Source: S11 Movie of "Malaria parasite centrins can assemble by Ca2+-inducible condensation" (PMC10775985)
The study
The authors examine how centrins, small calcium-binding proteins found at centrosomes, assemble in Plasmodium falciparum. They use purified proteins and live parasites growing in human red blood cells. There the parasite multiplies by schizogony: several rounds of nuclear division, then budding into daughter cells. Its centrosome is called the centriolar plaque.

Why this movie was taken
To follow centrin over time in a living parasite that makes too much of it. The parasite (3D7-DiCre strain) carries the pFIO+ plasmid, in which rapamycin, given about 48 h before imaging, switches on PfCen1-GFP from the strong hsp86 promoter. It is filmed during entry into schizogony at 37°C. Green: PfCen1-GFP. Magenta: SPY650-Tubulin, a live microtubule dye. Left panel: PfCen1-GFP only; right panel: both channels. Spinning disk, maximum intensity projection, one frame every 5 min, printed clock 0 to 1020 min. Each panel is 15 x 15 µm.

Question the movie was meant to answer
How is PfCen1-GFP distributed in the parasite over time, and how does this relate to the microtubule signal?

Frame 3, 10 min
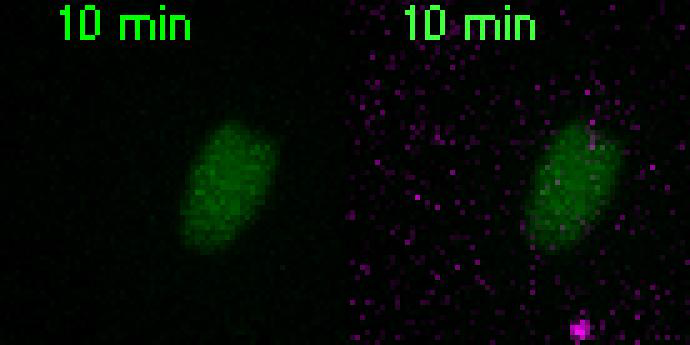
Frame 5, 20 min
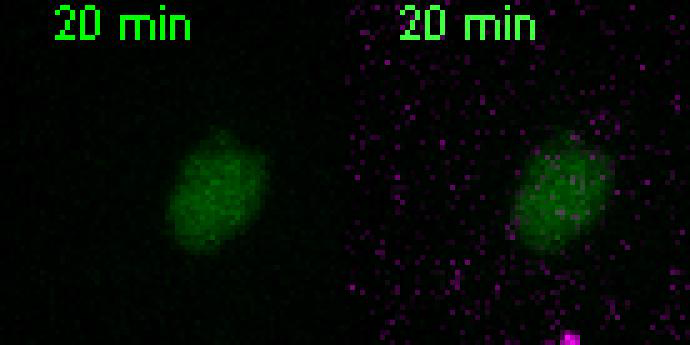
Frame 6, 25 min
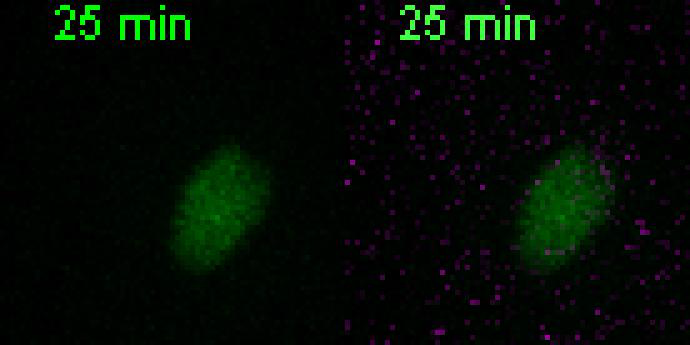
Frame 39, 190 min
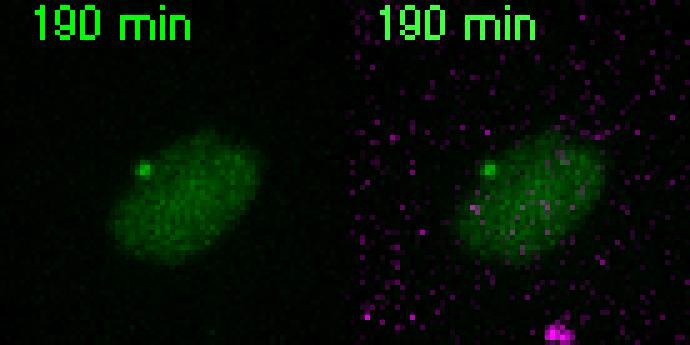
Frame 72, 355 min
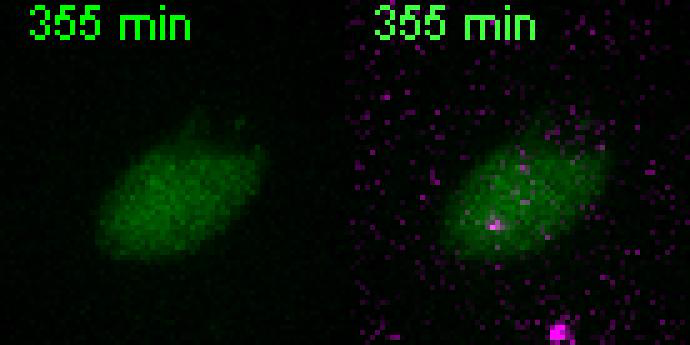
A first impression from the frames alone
PfCen1 assembly begins more than three hours before any lasting microtubule array. Seen: a compact PfCen1-GFP focus first rises above the graininess at 135 min and is regular from 160 min. A lasting tubulin array is not established until about 355-370 min, and the soluble pool was about 10% dimmer than at the start when the focus appeared. Inference: excess centrin can assemble without a spindle and without a visible rise in concentration, so another trigger (calcium, a modification, a nucleating surface) or a slow nucleation delay probably sets the onset. This premature assembly may be what the movie was made to show; the absence of a concentration rise is the less expected part.

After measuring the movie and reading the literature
Excess centrin clumps before the first spindle
In one malaria parasite making too much centrin, bright centrin specks appear more than three hours before the first division spindle, as the source paper already reports with this movie; what sets them off was not tested here.

Untested first: this movie has no calcium reporter, plaque or DNA marker, or calibrated concentration. It can show the order of events in one cell, not their cause.

When the malaria parasite prepares to divide, centrin gathers at its centrosome. This parasite makes too much PfCen1-GFP. The reader noticed specks long before any lasting microtubule array, without a rise in the soluble pool.

The order holds in 1 of 1 cell. None of the first 24 frames has a GFP peak above the noise threshold. A focus is clear at 135 and 160 min, present in 6 of 7 frames at 165-195 min and in 11 of 11 at 300-350 min. The lasting tubulin mass appears around 355 min and is strong from 370 min, about 200 minutes later. The focus vanishes in 7 of 44 frames after first appearing, so it may have formed earlier than first seen.

Two qualifications. First, 'no lasting array' is not 'no microtubules'. Brief tubulin spots occur inside the cell from 180 min and the in-cell signal creeps up, which would suit a faint hemispindle, the structure known to precede the mitotic spindle. But the first hour was also slightly above background, so this is suggestive only. Those spots lie 3.2-5.4 um from the focus in 6 of 6 frames.

Second, the pool. There is no net rise from start to onset, as the reader said, though the drop is about 6%, not 10%. The pool dips for an hour and then climbs 7-12%, yet scaling for cell size removes most of that climb. Total GFP rises by a third as the cell grows. Clipped 8-bit projections cannot decide whether concentration rose, so they cannot rule out concentration as the trigger.

The source paper already makes the main point, citing this movie. Fig 5D seems to show this very cell, with the spindle at about 370 min and ECCA formation marked at about 190 min. Fig 5F plots 45 strongly expressing cells, with first foci about three hours before the spindle on average and earlier than with the weaker promoter. The authors also discuss the inference: the pool looks sub-threshold just before foci, so they suggest surface-assisted nucleation, calcium and cell-cycle control. The calcium-binding-dead mutant forms none.

Best explanation, largely from the paper's data: excess centrin assembles early once the cell is loaded and permissive, perhaps seeded at the plaque. What is left as new is a single-cell detail of timing. A sound reading of the movie, but not a new finding.

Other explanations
1. Seeding at the centriolar plaque then detachment (about 45%; compatible with the main explanation). For: S12 and text. Against here: tubulin spots lie 3.2-5.4 um from the focus in 6 of 6 frames. 12 of 12 early foci lie within 0.75 um of the outline, but so do 71% of noise peaks. Untested: no plaque marker.
2. A faint hemispindle already present at onset (about 50%; compatible). For: the prior paper finds hemispindles before centrin foci (24 of 52 carried centrin), and tubulin creeps up from about 180 min. Against: nothing stands out at 0-155 min, but this dye and display are insensitive. Deconvolved raw tubulin, which the authors used, is not available.
3. A concentration-independent trigger, such as calcium or a modification, as sole cause (about 15%). For: EFh-dead forms no foci; no net pool rise. Against: onset depends on promoter strength. Untested.
4. Foci formed more than 30 min earlier but undetected (about 25%). For: dropouts in 7 of 44 frames. Against: 0 of 24 earlier frames.
5. Noise or tag aggregation (under 5%). Noise: 0 of 24 null frames. Aggregation: Proteostat-negative, and untagged T2A gives more non-centrosomal foci, with high antibody background.

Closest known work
Nearest: PMC10775985 (opened, source): apparently the same cell, the same order of events, population plots, and calcium, nucleation and cell-cycle triggers discussed. Left as new: only that faint foci can be detected up to about 55 min before the figure's ECCA mark, in one cell.
PMC8473725 (opened): weaker PfCentrin1-GFP; hemispindle before centrin focus, brighter cells show the focus earlier, endogenous centrin gathers before the first mitotic spindle. Differs: foci at the plaque, lower expression.
PMC10180636 (opened): PfSlp and centrin recruited together at hemispindle stage; no centrin overexpression.
PMC8349556 (opened): endogenous pericentrin granules in late G2/early mitosis; fragments condense above a threshold. Other protein and organism.
PMC3698172 (abstract only): excess centrin-2 foci in human cells after CDC25B overexpression.

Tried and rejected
Repeated frames: none (minimum difference 4.6). Noise as first focus: 0 of 24 null frames above threshold. Saturation: none in the frames tested up to 265 min; clipped from 300 min. Rim location of early foci: too near the noise rate. Co-location of focus and tubulin spots: 0 of 6. Pre-onset pool rise: present in blocks from 30 to 160 min, absent over 0-160 min, and mostly removed by size scaling, so dropped as a claim. Bleaching: not separable from expression and shape change. Absence of a hemispindle: not demonstrable here.

